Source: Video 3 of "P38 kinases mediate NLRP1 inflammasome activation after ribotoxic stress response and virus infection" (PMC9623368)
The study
The authors use reporter cell lines, including immortalised human N/TERT-1 keratinocytes, to ask which stress signals and infections lead to NLRP1 inflammasome assembly, and through which signalling steps.

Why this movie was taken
It is one of a set of live recordings of the same reporter keratinocytes under different treatments (DMSO control, talabostat, anisomycin, lactimidomycin). Here the cells received 15 µM anisomycin, an antibiotic that inhibits protein synthesis by interfering with peptide bond formation. Green is C1C-EGFP, the caspase-1 CARD fused to EGFP; it is a reporter designed to move from a diffuse distribution into a single speck per cell if an inflammasome assembles. Red is propidium iodide in the medium, a dye that labels cells whose plasma membrane has become permeable. Grayscale is phase contrast. Single panel, wide-field microscope, 20x objective, one image every 20 min for 20 h; the printed clock is hh:mm after stimulation. No scale bar is given.

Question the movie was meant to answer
Does anisomycin change the distribution of the reporter, cell shape or membrane integrity, and if so, when and in which cells?

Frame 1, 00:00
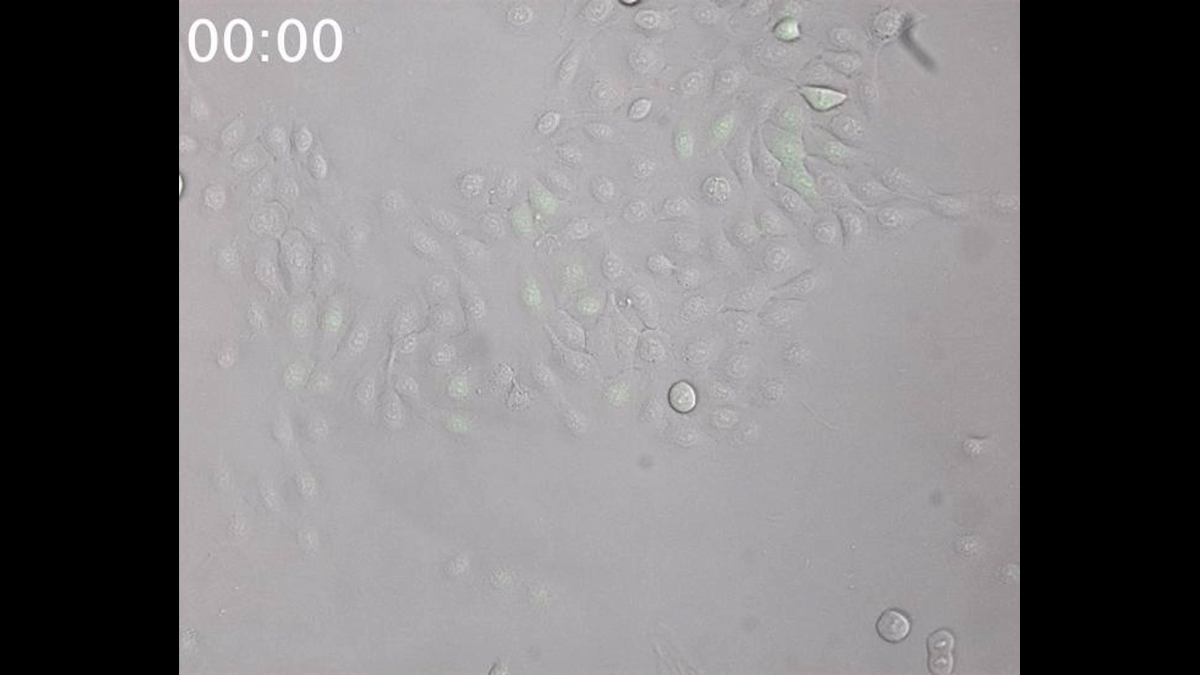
These human keratinocytes carry a built-in alarm, NLRP1. From other work, NLRP1 cleaves itself but stays silent while its N-terminal part holds the C-terminal CARD fragment in check. Once freed, that fragment clusters and nucleates ASC, which recruits caspase-1 through CARD-CARD contacts. Caspase-1 then matures IL-1β and cuts gasdermin D, whose pores can lead to membrane rupture. C1C-EGFP borrows the recruitment step, so assembly should gather it into one speck, while propidium iodide entry reports loss of the membrane barrier. Anisomycin blocks the ribosome's peptidyl transferase centre, and is known to make ribosomes stall and activate the kinase ZAKα, and with it p38 and JNK. The experiment asks whether this stress reaches the inflammasome or merely stops protein synthesis.

At time zero the alarm appears off. Most cells lie flat and spread in loose patches, with nuclei and nucleoli visible by phase contrast. C1C-EGFP is diffuse across nucleus and cytoplasm, and detectable only in a minority of cells, so specks in dim cells could be missed. I see no convincing speck and no clear propidium iodide-positive nucleus. A few cells are already rounded; the two-lobed one is probably dividing, so rounding alone will not prove a drug response.

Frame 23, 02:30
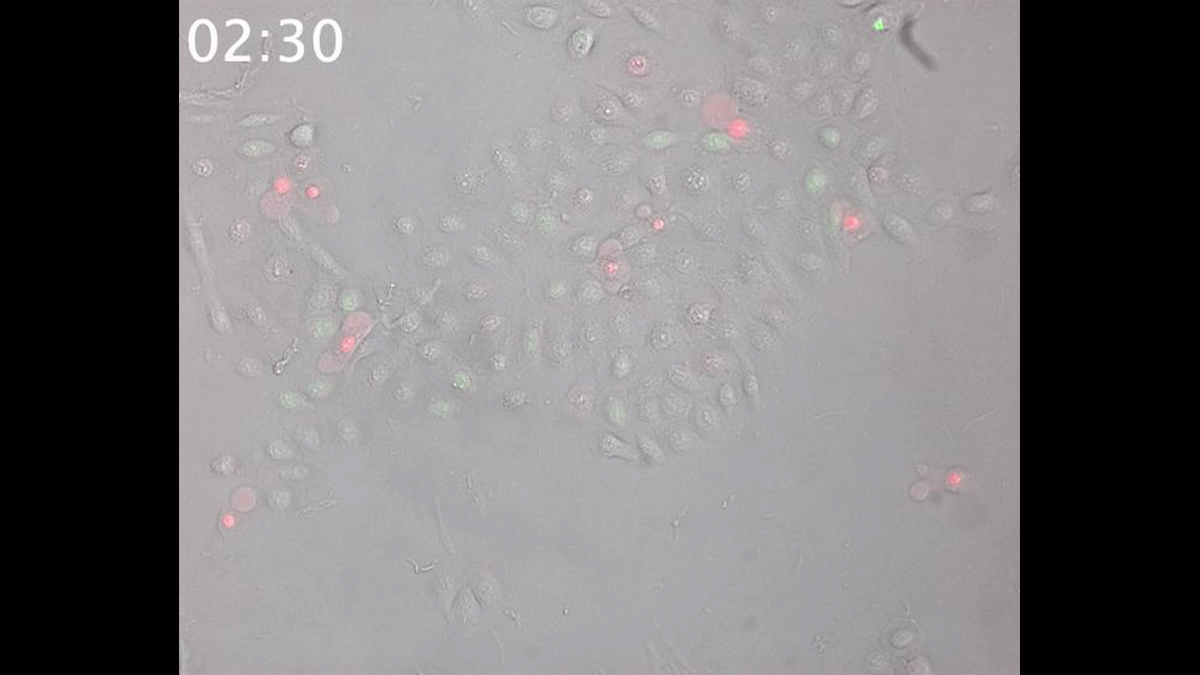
Some keratinocytes begin to die lytically from about 01:30. The first cells take up propidium iodide faintly, with nucleoli standing out, probably because the dye also binds ribosomal RNA. The earliest already push out a pale, weakly stained balloon by 01:40 to 01:50, and by 02:00 to 02:30 their nuclei are compact and intensely labelled and the balloons have grown. In the cells I can follow, dye entry comes before the largest ballooning, as expected if pores admit small molecules and water swells a membrane detaching from its cortex. The interval from faint to intense labelling differs, from about 20 minutes in some cells to nearly an hour in others. This resembles gasdermin D-driven pyroptosis, but the movie does not show the pore's identity.

Around ten cells are affected, scattered among intact neighbours, so each cell seems to reach its threshold independently. In other work, ZAKα and p38 phosphorylate NLRP1's linker, promoting its assembly (PMC11903881), which could fit this delay.

The reporter evidence lags: most C1C-EGFP-positive cells remain diffuse. One intense compact signal at 02:30 is a candidate speck. It appears within ten minutes in a cell that had no measurable reporter at 02:20, so a dim cell can still report assembly. Most dying cells show too little reporter to judge.

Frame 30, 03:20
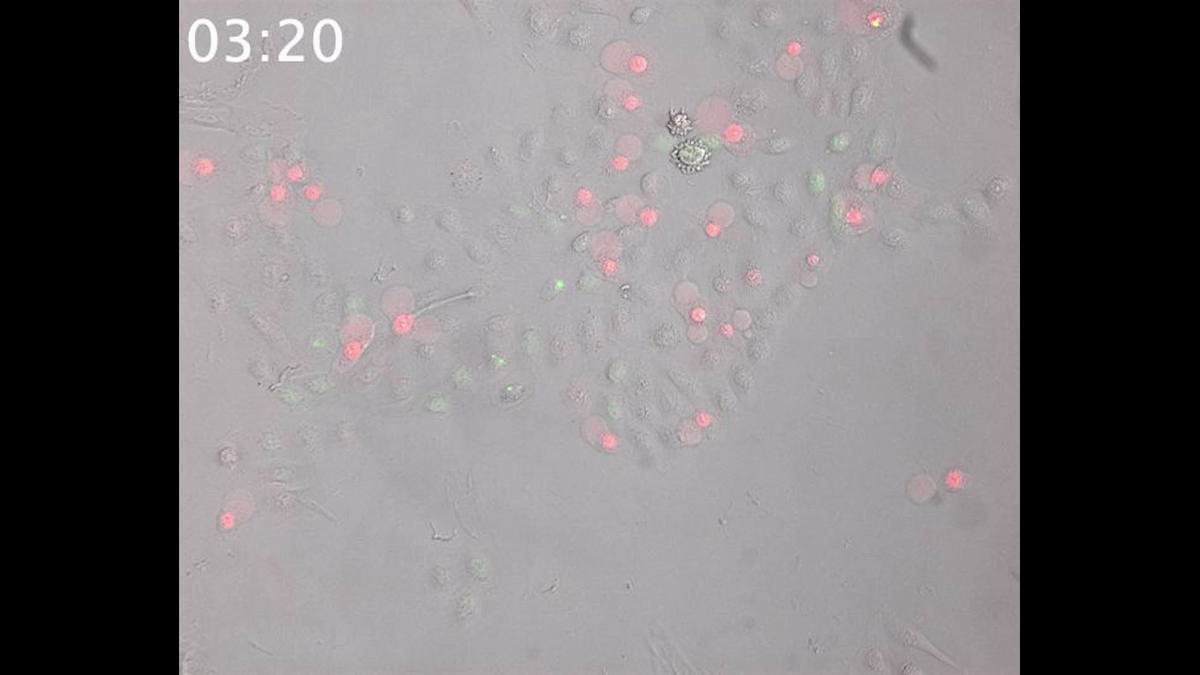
The inflammasome reporter now links to lytic death. The cell with the candidate speck at 02:30 keeps its focus, takes up propidium iodide by 02:50 and balloons, so here assembly precedes membrane failure by about 20 minutes, as expected if caspase-1 opens gasdermin D pores. In the central patch, a cell with diffuse C1C-EGFP gathers it into one intense point between 02:50 and 03:10 while its surrounding signal fades, which fits recruitment from an existing pool and needs no new protein synthesis. This cell and two neighbours with newer compact foci still exclude the dye at 03:20.

Lysis has spread to roughly 25 cells, many with too little reporter to score, while others stay spread with diffuse reporter.

Two adjacent keratinocytes do something different: they contract and bleb in turn, the first at 03:00 and the second at 03:20, without taking up dye. The first shows a weak compact reporter signal at 02:40 to 02:50, just before it contracts, so a small assembly there is possible. The second shows reporter only once it rounds, spread over the cell body, where shrinkage alone could raise the signal. Their shape looks apoptotic, perhaps driven by ribotoxic JNK signalling, loss of short-lived survival proteins or weak caspase-1, though an early stage of lytic death remains possible.

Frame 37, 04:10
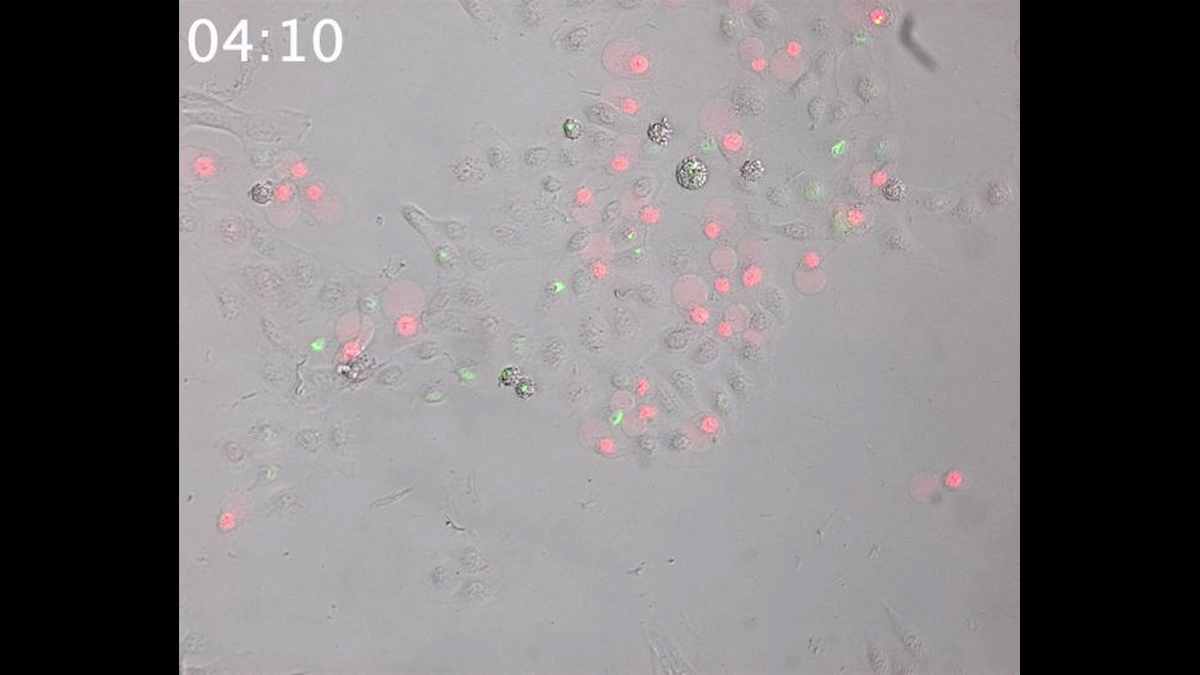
The keratinocyte response now divides in two: lysis slows while dye-excluding contraction spreads. Only a handful of cells join the lytic group, mostly by 03:50, whereas contracted, blebbing cells rise from two to about eight. The first two still exclude propidium iodide after more than an hour, which strengthens the apoptotic reading over early lysis.

Speck formation and lysis also come apart. The central-patch cell keeps its intense C1C-EGFP focus at 04:10 without dye entry. At least one neighbour that carried a focus at 03:20 contracts by 03:30 instead of ballooning, so the fates do not sort simply by speck status. Other cells concentrate previously diffuse reporter into bright, compact signals, although shrinkage could produce some of this.

Perhaps these cells lack enough gasdermin D activity, or abundant C1C-EGFP occupies sites caspase-1 needs. In other cells with little gasdermin D, caspase-1 can drive apoptosis; ribotoxic JNK signalling could also do so independently. Many cells remain spread.

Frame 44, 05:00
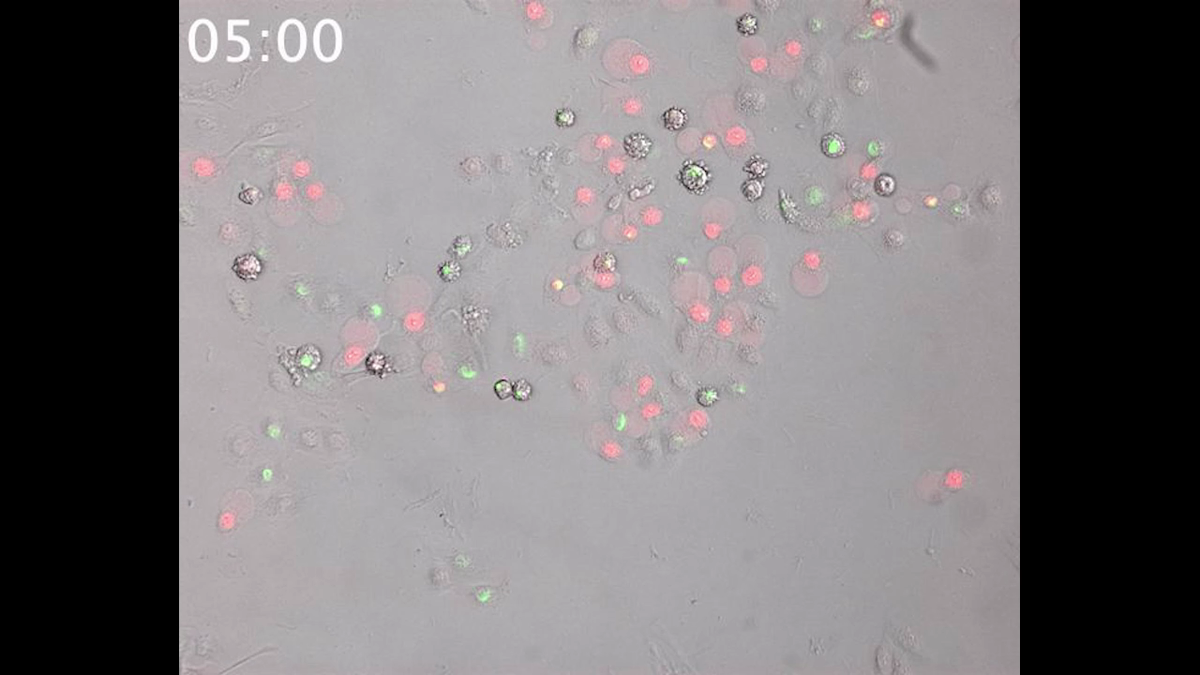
The two keratinocyte fates keep advancing, and several reporter cells that seemed to resist lysis were only delayed. The central-patch cell that had gathered its C1C-EGFP into one focus by 03:10 finally takes up propidium iodide at 04:50 and balloons by 05:00, so its membrane failed about 100 minutes after assembly, against about 20 minutes in the first speck cell. At least three other cells with compact reporter also become dye-positive, so the 04:10 separation of specks from lysis was partly a matter of timing. This lag probably reflects the time needed to build enough active caspase-1 and gasdermin D pores, perhaps slowed by the reporter competing for CARD sites.

Two adjacent central cells diverge from the same start. Both already carried small compact foci, yet one is strongly dye-positive with a balloon by 04:20 to 04:30, while the other contracts at 04:30 to 04:40 beside it. Inflammasome assembly may therefore precede either fate.

Dye-excluding contraction spreads faster, from about eight cells to roughly twenty, while the early contracted pair still shows no clear dye entry. Some contracting cells already carried bright, condensed reporter, including one that blebs between 04:40 and 05:00, although those broader signals are not all convincing specks. Contraction in reporter-poor cells could equally come from ribotoxic JNK signalling or loss of short-lived survival proteins.

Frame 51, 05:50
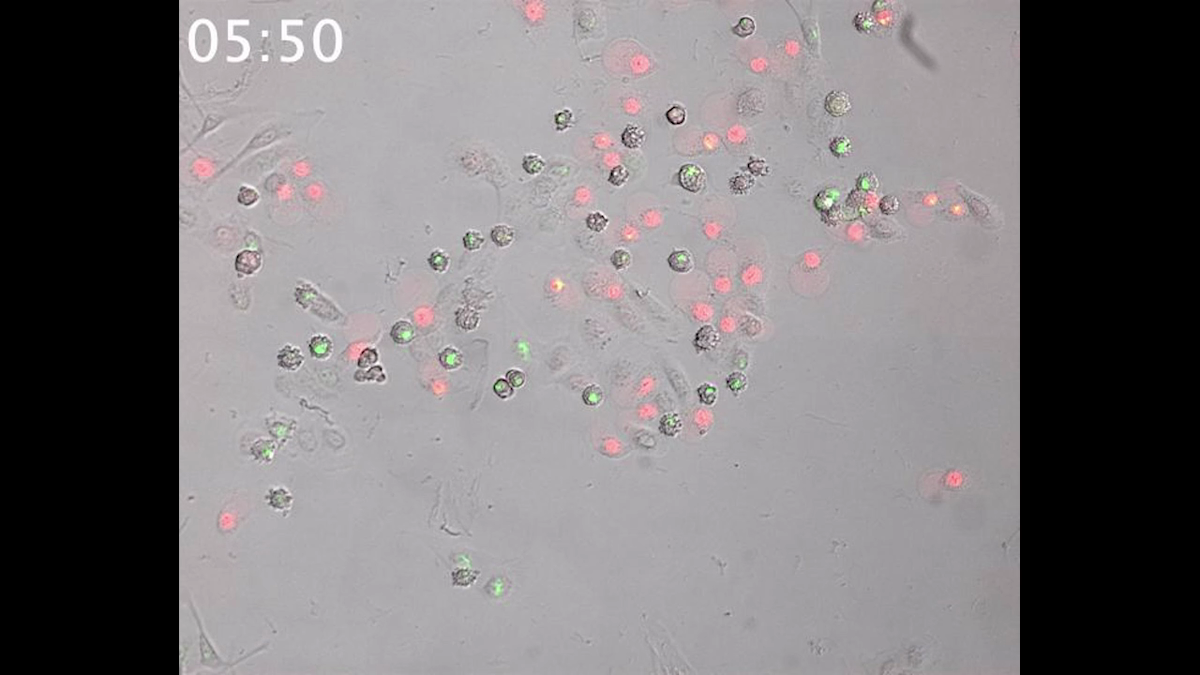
Contraction is now the main fate: dye-excluding keratinocytes roughly double from about twenty to forty, while lysis nearly stops. The clearest new propidium iodide uptake is in a cell at the edge of the right-hand group, whose compact C1C-EGFP was dye-free at 05:00 and is dye-positive by about 05:30.

Most of the new contractions I can follow begin in spread cells already carrying concentrated reporter. In the central patch, one such cell blebs at 05:20, is a smoother sphere by 05:30 and still excludes dye at 05:50. Shrinkage therefore cannot explain that earlier concentration, although many rounded cells show broad or multiple patches rather than a single speck.

This order strengthens the link between reporter assembly and contraction. C1C-EGFP lacks the protease domain, so abundant reporter may occupy CARD sites, limit caspase-1 and gasdermin D cleavage, and leave slower, apoptosis-like death, perhaps through ASC-recruited caspase-8 or weak caspase-1. Reporter-poor cells also contract, so ribotoxic JNK signalling or loss of survival proteins probably contributes.

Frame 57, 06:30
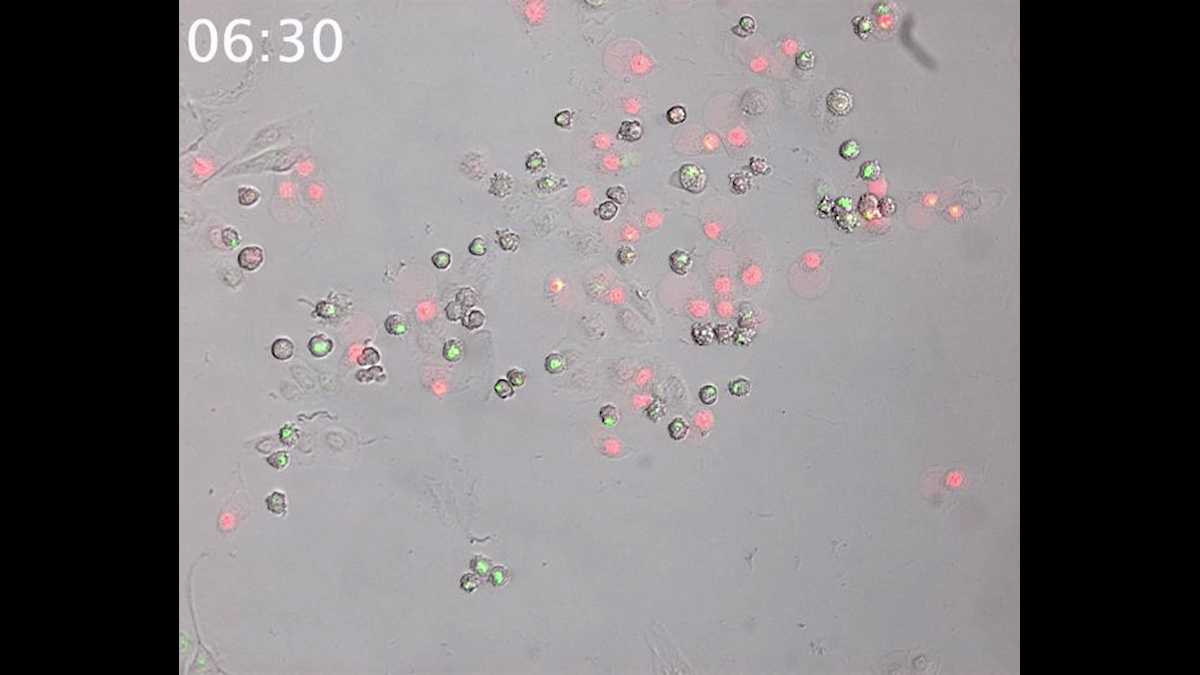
Contraction continues to claim the remaining keratinocytes, rising from about forty cells to more than fifty, while I find no clear new ballooning lysis. Three still-spread cells with compact C1C-EGFP at 05:50 all round up: one in the lower pair by 06:00, one below the central patch by about 06:20, and the lower pair's other cell by 06:30. None shows clear dye uptake, so assembly preceding contraction is now seen repeatedly. Beside the lysed group, several cells with little or no detectable reporter contract within half an hour, so a reporter-independent route remains possible.

Blebbing is itself a passing phase: a reporter-poor cell on the left is strongly blebbed at 05:50, smooth by 06:10 and still dye-free. In apoptosis elsewhere, caspase-3 cleaves ROCK1, and actomyosin contraction drives blebs until ATP or cortical tension probably runs down. That fits here, though caspase activity is not measured. Existing ghosts stay dye-positive, and a few flat cells persist.

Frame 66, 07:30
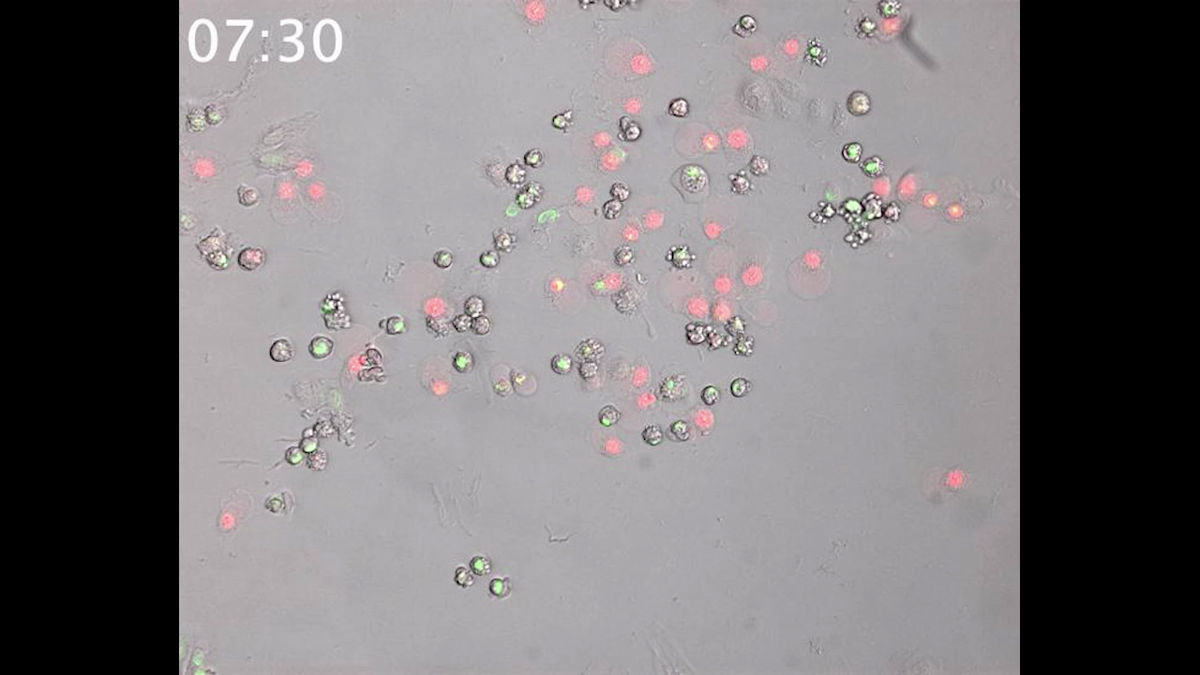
Contraction has now taken most of the last spread keratinocytes. A reporter-poor flat cell in the central patch rounds up between 07:10 and 07:20, and cells beside the lower-left group collapse in turn, one by 06:40 and others by 07:20 to 07:30. At the left edge, two cells become blebbing, reporter-positive balls by 07:00 and 07:20, while the spindle cells beside the ghosts draw in their long tails by 07:30 but stay spread. None shows clear dye uptake on contracting. These late responders probably reached the same stress threshold more slowly, with or without detectable assembly.

The contracted state is not always an endpoint. Two compact, reporter-positive cells below the centre, shrunken and dye-free at 06:30, grow pale, clear-edged balloons by 07:20 to 07:30, with only faint dye at most. The second cell of the pair that contracted first also swells: its granular body with a bright C1C-EGFP patch now sits inside a lifted, clear membrane that widens through the hour. This swelling looks like early secondary lysis, perhaps as caspase-3 cleaves gasdermin E or membrane integrity simply fails.

Blebbing is not uniformly transient: several cells keep blebbing for the hour, and the central row and right-hand cluster now carry larger, bead-like lobes. This fits apoptotic fragmentation, although caspase activity remains unmeasured.

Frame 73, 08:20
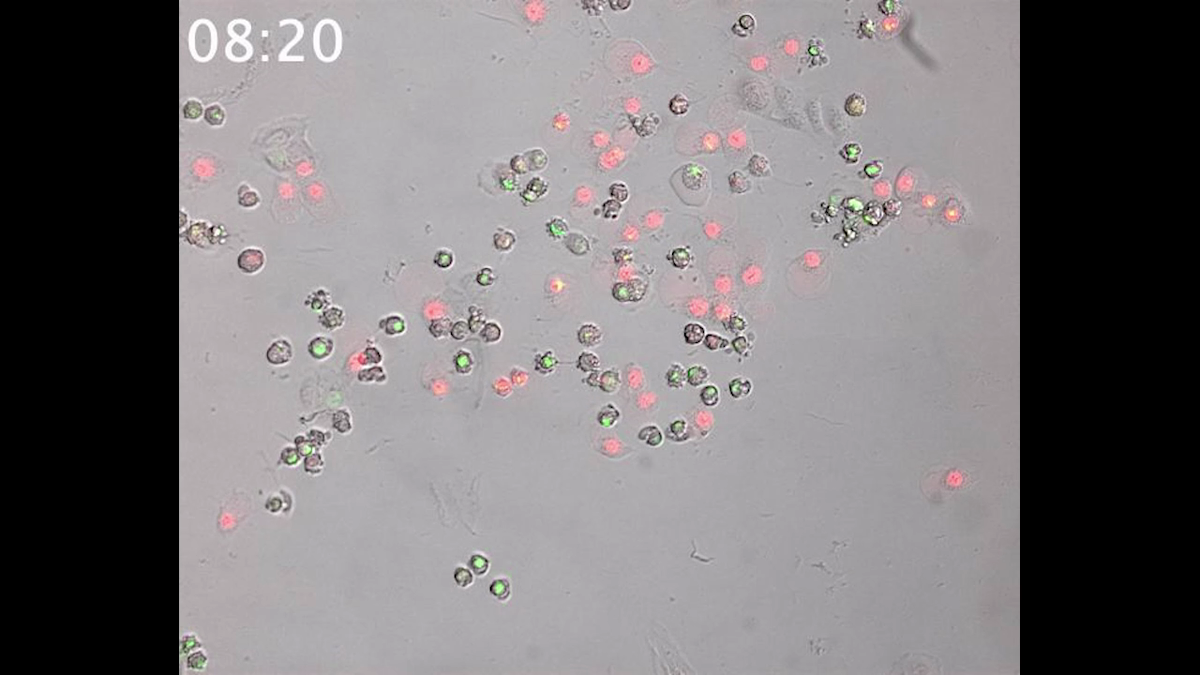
The contracted keratinocytes are now losing their membrane barrier too. The two that were ballooning at 07:30 become strongly propidium iodide-positive by 07:40, as their balloons vanish, and a reporter-positive cell above the central patch, contracted and dye-free at 07:30, turns pale by 07:50 and dye-positive by 08:10. These conversions support the secondary-lysis reading. Here swelling precedes clear dye entry, unlike in the first lytic cells, perhaps because volume control fails before large pores or rupture admit much dye. Gasdermin E remains a guess.

Late contraction continues alongside. Two flat cells with diffuse C1C-EGFP round up between 07:40 and 08:10 as the reporter becomes compact and brighter; contraction and concentration coincide, so a true speck cannot be separated from shrinkage. A reporter-poor neighbour rounds up as well.

The large cell with a bright reporter patch, which contracted at 03:20, keeps ballooning: its granular body now lies to one side of a wide clear membrane, and it still shows no strong dye entry after five hours. Reporter clustering and contraction therefore need not bring rapid permeability. The spindle cells near the left-hand ghosts have shortened but remain spread.

